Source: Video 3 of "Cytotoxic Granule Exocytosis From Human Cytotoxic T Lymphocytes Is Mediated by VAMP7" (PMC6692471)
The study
Cytotoxic T lymphocytes kill target cells by releasing cytotoxic granules at the contact site, the immunological synapse. The authors test which vesicle-membrane SNARE proteins (VAMPs) serve this release in primary human CD8+ T cells, using live imaging, co-localization, toxin treatment and knockdown.

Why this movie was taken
It compares two candidate VAMPs in the same cell. A bead-stimulated human CD8+ T cell expresses VAMP7-mCherry (red) and VAMP8-TFP (teal fluorescent protein, shown green). It settles on an anti-CD3-coated coverslip, which stands in for a target cell, and calcium is supplied. TIRF microscopy shows only fluorescence close to the glass. Three panels: VAMP7-mCherry left, VAMP8-TFP middle, merge right. White arrows are the authors' marks. The clock, apparently min:s, runs from 00:00 to 04:02. Acquisition was 5 Hz for the matching figure; this file has fewer frames than the stated 1200. Scale bar stated as 5 µm.

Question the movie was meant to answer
Where and when do vesicles carrying each VAMP appear and fuse at the contact, and do the two labels coincide?

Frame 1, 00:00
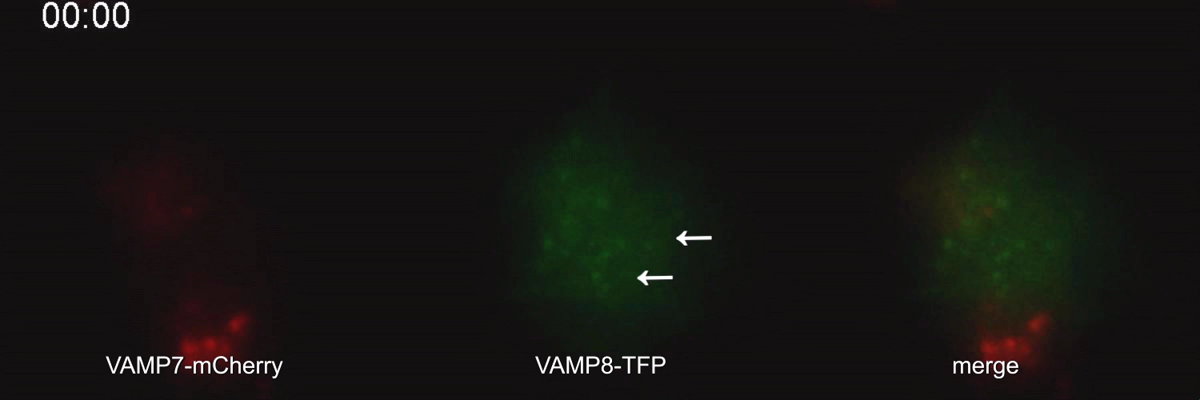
A killer T cell that recognizes a target through its T cell receptor builds an immunological synapse, moves its centrosome and cytotoxic granules there, and, with calcium entry, releases perforin and granzymes. Fusion requires a SNARE on the vesicle, a VAMP, to zip up with syntaxin and SNAP partners on the plasma membrane. In other work, VAMP8 has been linked to recycling endosomes, and to granules in some studies, while VAMP7 is typical of late endosomes and lysosomes, so the two could mark different carriers or successive steps of one route. Here anti-CD3 replaces the target, and TIRF reports only vesicles within roughly 100–200 nm of the contact.

The cell already has membrane near the glass: VAMP8 forms a broad, dim footprint with many small puncta, probably endosomal vesicles beneath the contact, over a haze that may be plasma-membrane VAMP8 or out-of-focus vesicles. VAMP7 is mostly a diffuse glow on one flank with perhaps one or two faint puncta, suggesting its compartment still sits deeper. The bright VAMP7 cluster lies at or beyond the footprint's edge and may belong to a neighbouring cell. The labels appear largely separate so far, and one frame cannot show whether any vesicle is docked or fusing.

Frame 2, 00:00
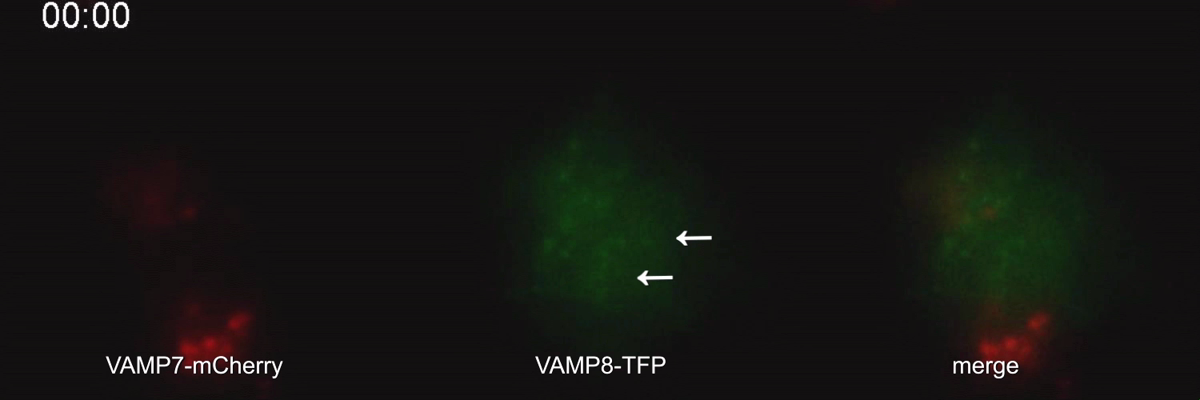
The cell's two vesicle pools barely change over this interval, which lasts less than a second by the clock. The small VAMP8 puncta look fainter and less distinct across much of the footprint, including near the authors' lower arrow, while the broad haze persists. Small endosomal carriers can move in and out of the thin TIRF layer this quickly, but such general softening could equally be focus or compression, so it is not evidence of fusion. Fusion would more convincingly show as one punctum brightening and then spreading or vanishing at a fixed site.

VAMP7 behaves differently: one faint punctum beside the diffuse glow stays essentially in place and looks slightly clearer, within the VAMP8 footprint but without an obvious matching VAMP8 spot. It is probably a late endosome or lysosome held near the contact. The bright VAMP7 cluster at the footprint's edge also keeps its arrangement, suggesting relatively immobile organelles on this timescale, whichever cell owns them.

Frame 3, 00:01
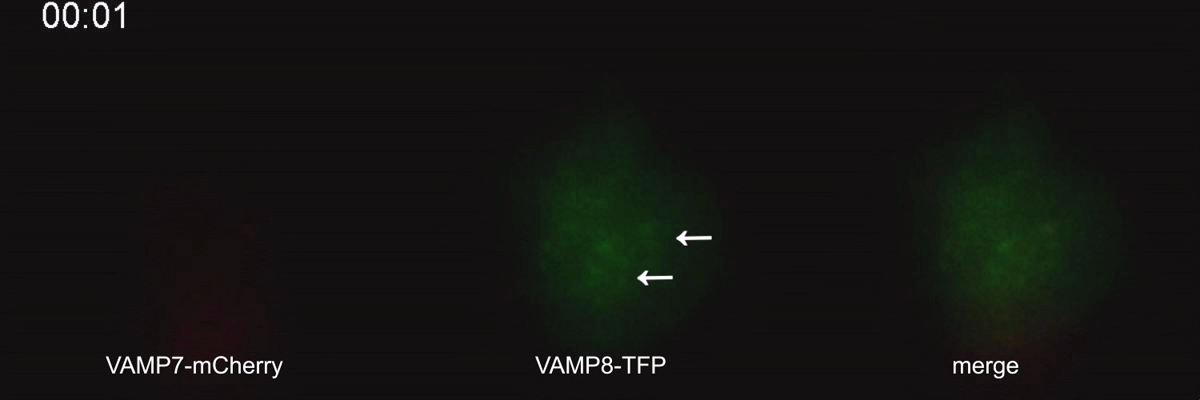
The T cell keeps only a blurred VAMP8 footprint at its contact while almost all VAMP7 signal drops out within about a second. The VAMP7 punctum, the diffuse glow and the bright edge cluster fade together, leaving only a faint haze near the former cluster. Exocytosis is unlikely to empty so many separate organelles at once, and no VAMP7 is seen spreading into the membrane. A change in focus, illumination angle or a cut in the recording is more plausible. If the optical section became shallower, the VAMP7 late endosomes or lysosomes probably lie deeper than the VAMP8 vesicles. That weakens my earlier suggestion that the VAMP7 punctum was held near the contact.

The VAMP8 haze persists, but its puncta soften further, leaving only indistinct brighter patches near the centre and inside the authors' arrows. No docked VAMP8 carrier can be picked out with confidence, so the softening of both labels together fits a shared change in focus or depth better than vesicle traffic. No fusion is resolved.

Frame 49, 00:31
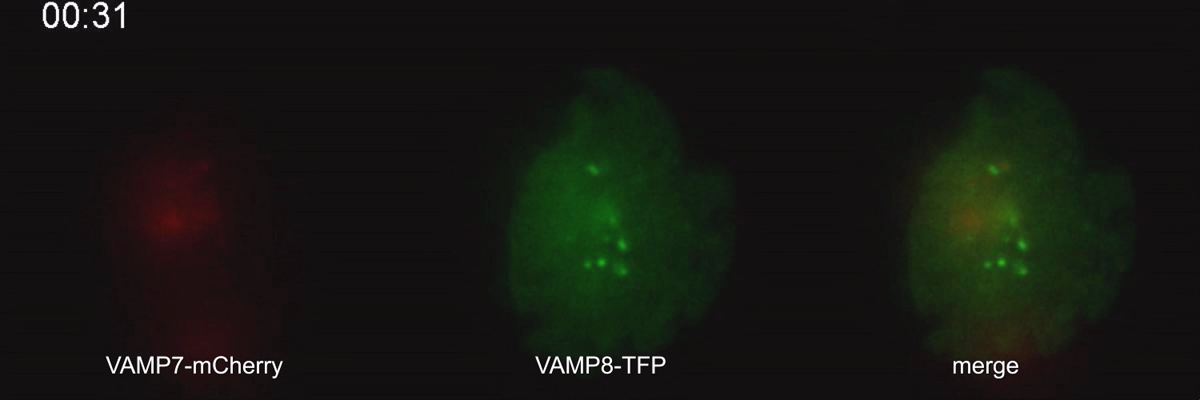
The T cell is spreading on anti-CD3 and already fusing VAMP8 carriers at its contact. The footprint roughly doubles in area and gains lobed margins, and about eight sharp VAMP8 puncta stand out within the first second or so. Several then blur into a wider, dimmer cloud at the same site and are gone within one to two seconds: at the authors' lower arrow (00:04–00:05), under the vertical arrow (00:08–00:09), the outlying punctum (00:15–00:16), one near the right margin (00:18) and one at the central cluster (about 00:24). A cloud that widens while its centre fades is what VAMP8 diffusing into the plasma membrane should look like, whereas a vesicle that backs away should dim without widening so much. In other CTL work, VAMP8 drives recycling-endosome fusion at the synapse (PMC5241346). Meanwhile most remaining carriers gather into a central cluster, probably hauled along microtubules or carried by inward actin flow.

VAMP7 is much rarer here. A single bright VAMP7 punctum appears at 00:03, stays close to VAMP8 puncta and travels inward with the group until it vanishes at about 00:27, with no VAMP7 cloud, so retreat is as likely as fusion. It could be a mixed carrier or two tethered vesicles, so my earlier view of largely separate labels needs this exception. The diffuse VAMP7 glow on one flank strengthens alongside VAMP8 haze, suggesting that a deeper endosomal or pericentrosomal pool is nearing the synapse.

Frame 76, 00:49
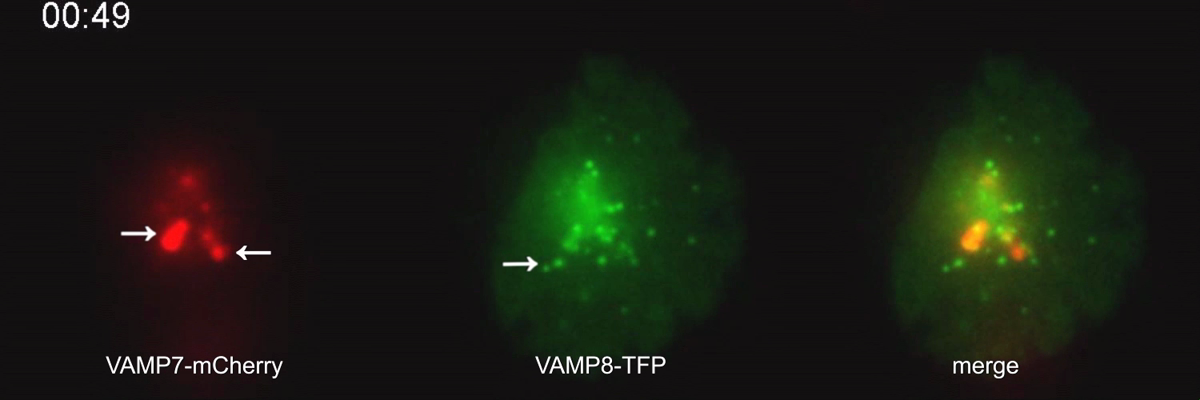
The T cell is now delivering its deeper endosomal compartments to the synapse. The diffuse VAMP7 glow resolves into a sharp, bright body between 00:34 and 00:37, as a second body appears nearby. Brightening almost in place suggests descent into the thin TIRF layer, supporting the earlier idea of a deeper pool nearing the contact. The VAMP7 bodies look larger than VAMP8 puncta, as expected for late endosomes or lysosomes, although brightness exaggerates size. The first elongates and persists, probably as two abutting organelles tethered at the contact. The second stays sharp until 00:48, then begins to dim at 00:49 as a faint VAMP7 halo rises around it. That could be the start of fusion, but the organelle is still there.

VAMP8 carriers multiply, including a pair arriving at the authors' arrow from about 00:43, and the central VAMP8 haze brightens sharply by 00:49. This is probably pericentrosomal recycling endosome arriving with the centrosome, which is unlabelled. Most VAMP8 puncta lack VAMP7. The large VAMP7 body overlaps some VAMP8 signal, perhaps a mixed compartment or carriers crowded against it.

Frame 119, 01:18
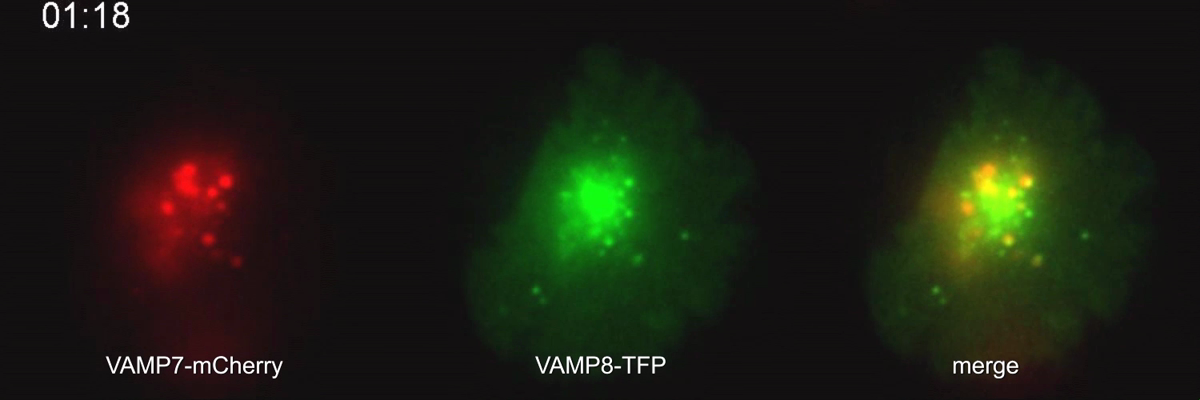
The T cell loses its marked VAMP7 organelles from the contact one by one while others take their place. The right-hand body drops to a faint remnant by 00:51, within about 1.5 seconds, and a short-lived VAMP7 halo around it fades with it. The elongated body resolves into two, supporting the abutting-organelle reading. The lower brightens into a broad cloud at 00:57–00:58 and loses its centre by 00:59; a distinct VAMP8 punctum sitting on it goes at the same moment. The upper is gone by about 01:01. Loss of single organelles while neighbours stay sharp argues against a focus change, and the brief haloes around the right and lower bodies fit fusion of late endosomes, lysosomes or granules. However, the haze left behind by the left pair lingers beyond 01:08, whereas released membrane protein would usually disperse within seconds, so retreat of some VAMP7 material to just above the TIRF layer remains possible there.

Meanwhile, several VAMP7 organelles brighten and cluster around a growing VAMP8 mass, probably as the recycling endosome and late endosomes converge near the centrosome. At the authors' arrow, the brighter VAMP8 punctum of the pair blurs into a wider cloud and is gone by 00:53, as a fusing recycling carrier would be; its dimmer partner goes slightly earlier. Some VAMP7 spots at the cluster's outer side now match distinct VAMP8 puncta, so mixed carriers look less exceptional than I suggested, although the VAMP8 haze makes central overlap unreliable.

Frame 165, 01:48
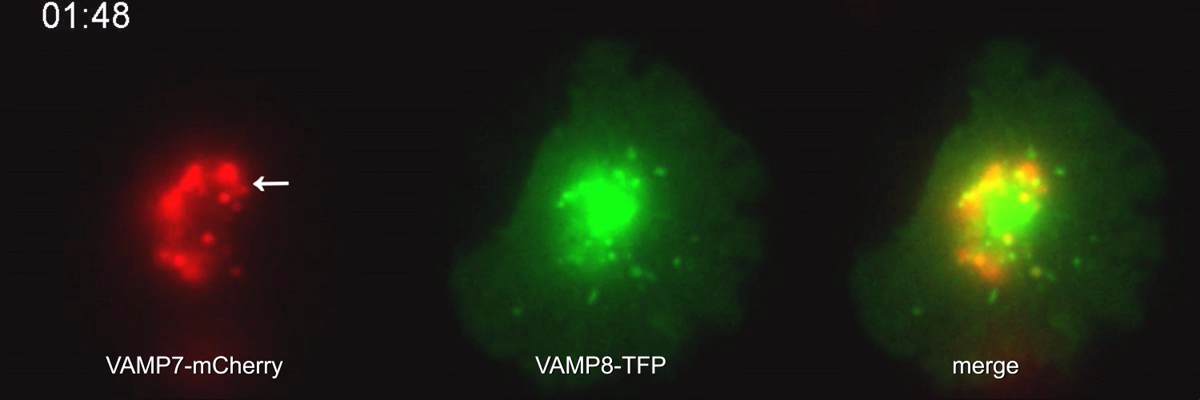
The T cell keeps feeding VAMP7 organelles to its synapse while losing another marked one. At the arrow, the VAMP7 organelle gains a close neighbour by 01:23, brightens and elongates by 01:33, shrinks to a small remnant at 01:39 and is nearly gone by 01:43. Nearby VAMP7 bodies stay bright, so the loss is local and fits fusion of a docked late endosome or lysosome, possibly as two abutting organelles in succession. No spreading into the membrane is resolved, so retreat, or merging with the brightening neighbour, remains possible.

On the opposite flank, diffuse VAMP7 sharpens into several bodies between 01:28 and 01:39, probably organelles descending into the TIRF layer. If this is the haze that outlasted the earlier left pair, retreat becomes likelier for those two. VAMP7 now forms a crescent around the brighter VAMP8 core, suggesting late endosomes flank a pericentrosomal recycling compartment. VAMP8 puncta shift around it, mostly without matching VAMP7, probably as recycling traffic.

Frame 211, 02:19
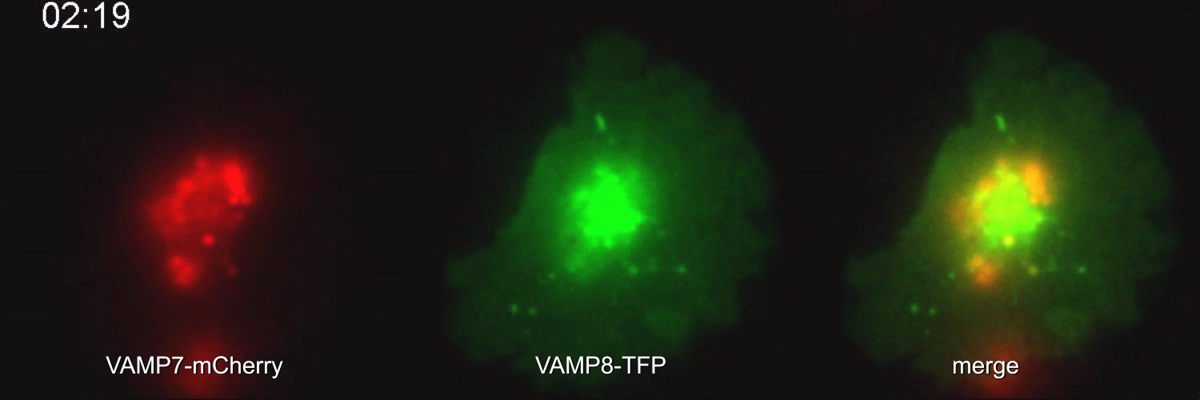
The T cell now holds some VAMP7 organelles at the synapse while others lose definition. Along the left flank, VAMP7 bodies fade progressively from about 02:04 into haze, whereas the upper-right body stays bright, elongates and abuts smaller neighbours by 02:19. This slow, one-sided loss is better explained by organelles pulling back or reshuffling around the centrosome than by fusion. The lower group repeatedly changes shape, then shrinks to a small isolated cluster by 02:14, where fusion of one member remains possible.

Two VAMP7 puncta below the core barely move for the whole 31 seconds, and each matches a VAMP8 punctum. Their shared, fixed position suggests mixed carriers tethered or docked at the membrane, and shows that docking need not lead quickly to fusion.

VAMP8 traffic continues without matching VAMP7: an outlying pair persists from about 02:04, one peripheral punctum brightens briefly at 02:14, and an elongated carrier appears by 02:19. These are probably recycling carriers.

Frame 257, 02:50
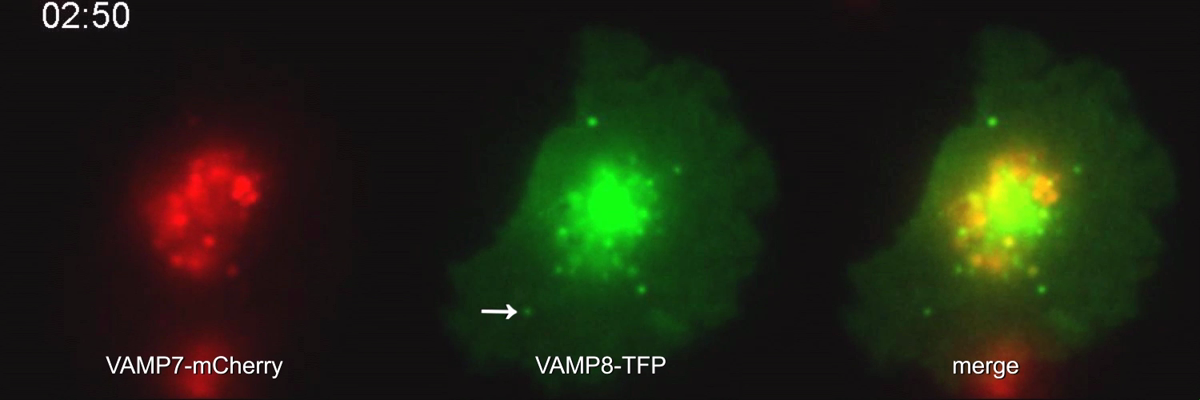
The T cell loses one docked-looking VAMP7 organelle while its neighbours stay. At the authors' arrow, the elongated upper-right body extends at 02:25, and by 02:29 a bright, rounded organelle stands apart at its outer end. It stays bright until 02:34 and is gone by 02:35, within less than a second, leaving a weak haze that fades over about another second while the abutting bodies remain sharp. A small, dim VAMP8 punctum overlapping it disappears at the same moment. This abrupt, local loss fits fusion of a late endosome, lysosome or granule, possibly one carrying some VAMP8. The haze is too weak to prove that VAMP7 entered the membrane, so retreat remains possible.

The left-flank VAMP7 haze sharpens again into several bodies from 02:35. That supports my view that its earlier fading was retreat or reshuffling, and shows that dimming here can be reversible. The two VAMP7 puncta below the core still hold their positions, probably tethered.

VAMP8 puncta become more numerous around the core, probably recycling carriers leaving or converging on it, and some overlap VAMP7. On the right flank, a VAMP8 punctum appears at about 02:30, holds its place for several seconds, then at 02:34–02:36 breaks up into a wider, fading cloud, which fits fusion of a VAMP8 carrier without VAMP7. The distant VAMP8 pair weakens, flickering, to one faint punctum at the arrow, so fusion is uncertain there.

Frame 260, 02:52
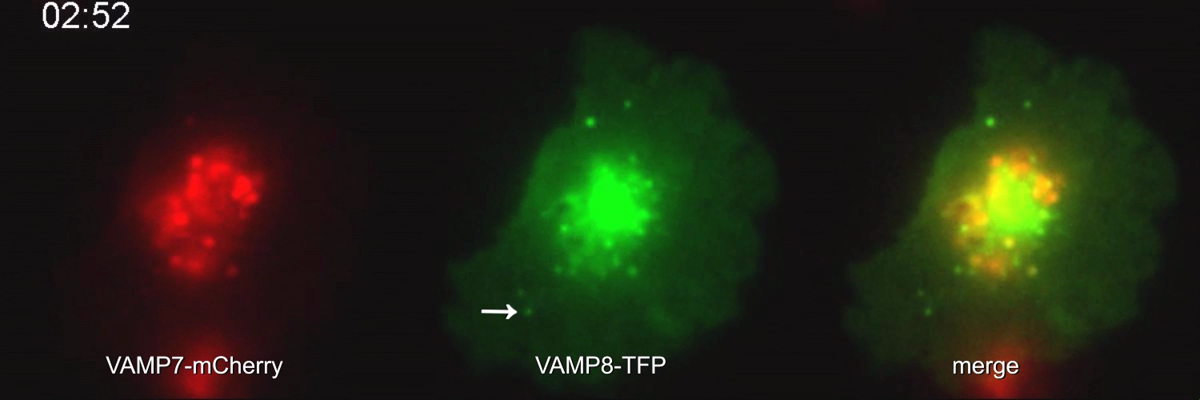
The T cell fuses what looks like another VAMP8 carrier within about two seconds, while the VAMP7 crescent and VAMP8 core hold their arrangement. A bright punctum out beyond the core's lower margin is lost between 02:50 and 02:51, and a wider, faint VAMP8 cloud takes its place and fades by 02:52. That is expected if VAMP8 spreads into the plasma membrane, and no VAMP7 marks the site. Another VAMP8 punctum, on the far flank, simply dims over about two seconds, so retreat is as likely there. New VAMP8 puncta appear toward the upper margin and beside the arrowed one, all without VAMP7, probably recycling carriers. If the one at the arrow is the partner that faded earlier, its loss was a change in depth rather than fusion.

At the crescent's upper-left end, a VAMP7 organelle sharpens by 02:51 and stays distinct, probably a late endosome or lysosome descending into the TIRF layer, with no clear VAMP8 match. The other VAMP7 bodies, including the two puncta below the core, barely move, consistent with tethering.

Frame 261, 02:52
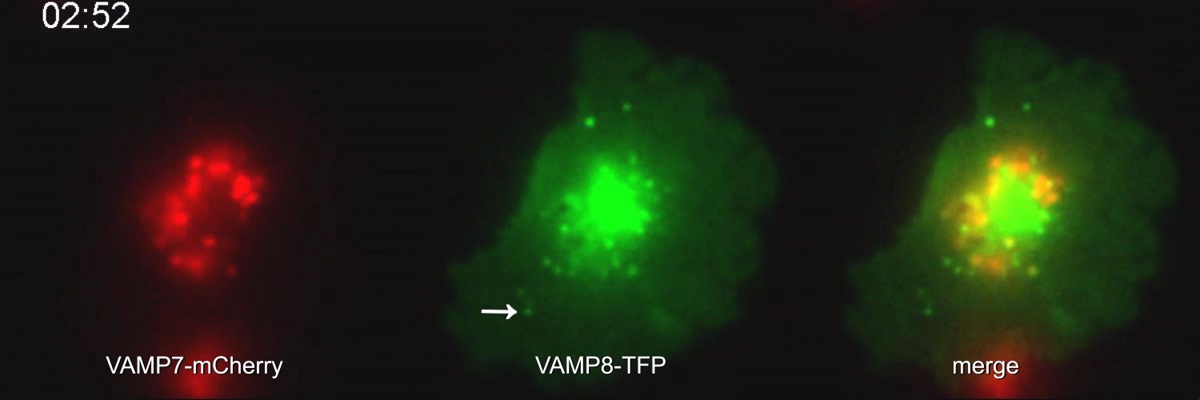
The T cell's vesicle pools do not visibly change over this sub-second interval. The diffuse VAMP7 signal inside the crescent drops sharply, leaving a dim hollow where the VAMP8 core sits, but the same drop has recurred about every five seconds (near 02:38, 02:43 and 02:48) and refilled each time within a few seconds. It is therefore almost certainly a periodic image refresh, and it says nothing about how much VAMP7 the core holds near the membrane.

The surrounding VAMP7 bodies, including the puncta below the core, hold their positions and stay distinct, so the late endosomes or lysosomes of the crescent remain in place. VAMP8 remains concentrated in the core, and the faint pair near the arrow persists without VAMP7, so no fusion is shown there.

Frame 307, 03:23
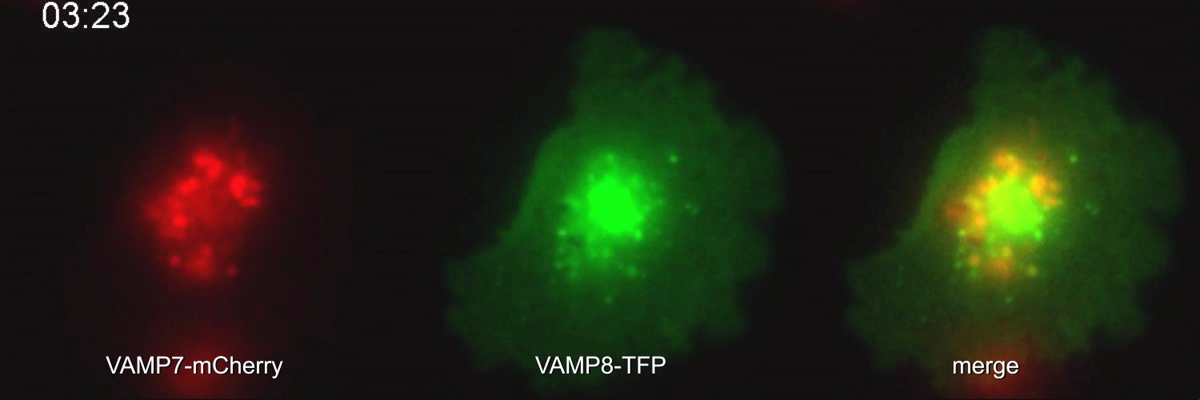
The T cell gives its clearest VAMP8 fusion so far, far from the core, while its VAMP7 organelles largely stay. At the arrow, one member of the faint pair fades while the other brightens in place from 02:56 and peaks at about 02:58. At 03:01 it begins to widen into a soft cloud, which dims to nothing by about 03:04 and does not return. Brightening of a docked carrier followed by spread at a fixed site is the expected course of fusion, with VAMP8 diffusing into the plasma membrane; no VAMP7 is there. Two puncta toward the upper margin also go. The dimmer fades by 03:02, and the brighter vanishes at 03:08 without any cloud, so loss alone does not mean fusion. New VAMP8 puncta appear on the opposite flank from about 03:13, so supply continues, probably as recycling traffic.

No bright VAMP7 organelle is clearly lost: two at the crescent's top draw together by 03:08, probably clustering. Below the core, the lower punctum stays at its site, but the upper one slips about one punctum-width away from the core between 02:52 and 03:03, its VAMP8 signal moving with it. Both labels travelling together support a single mixed carrier whose tether has shifted.

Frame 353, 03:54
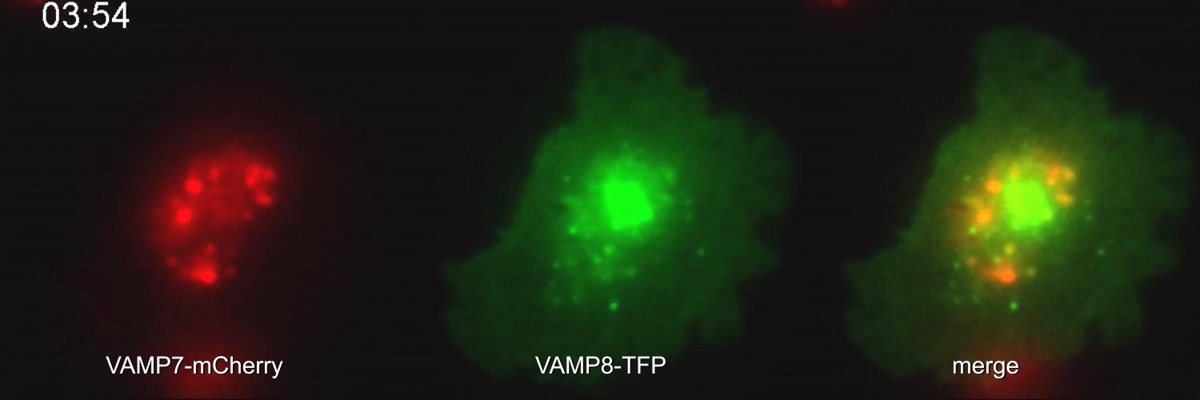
The T cell brings another VAMP7 organelle to its synapse while its left-flank VAMP7 bodies flare briefly. In the lower group, a bright body emerges from haze by 03:29, sharpens almost in place by 03:33, and persists as an elongated body to 03:54. It is probably a late endosome or lysosome entering the TIRF layer and becoming tethered, with no clear VAMP8 punctum matching it. The small VAMP7 punctum farthest from the core still holds position, supporting long-lived tethering.

At 03:47 the left flank and top of the crescent brighten together within a second, then return to near their former level by 03:49, while the right-hand group and VAMP8 change little. Recovery of the same bodies afterwards argues for a brief approach of this cluster to the contact rather than fusion. The pair at the crescent's top weakens in stages from 03:39, leaving only a faint remnant by 03:54, while the organelle just below rounds up and stays bright. Gradual fading favours retreat or regrouping, though fusion of one member is possible.

VAMP8 carriers turn over faster. An outlying punctum blurs into a wider, fainter cloud at 03:24–03:25 before it goes, which fits fusion. Another brightens nearby at 03:33 and is gone by 03:39, and new ones appear below the core and on the right flank by 03:54, without matching VAMP7, probably as recycling traffic.

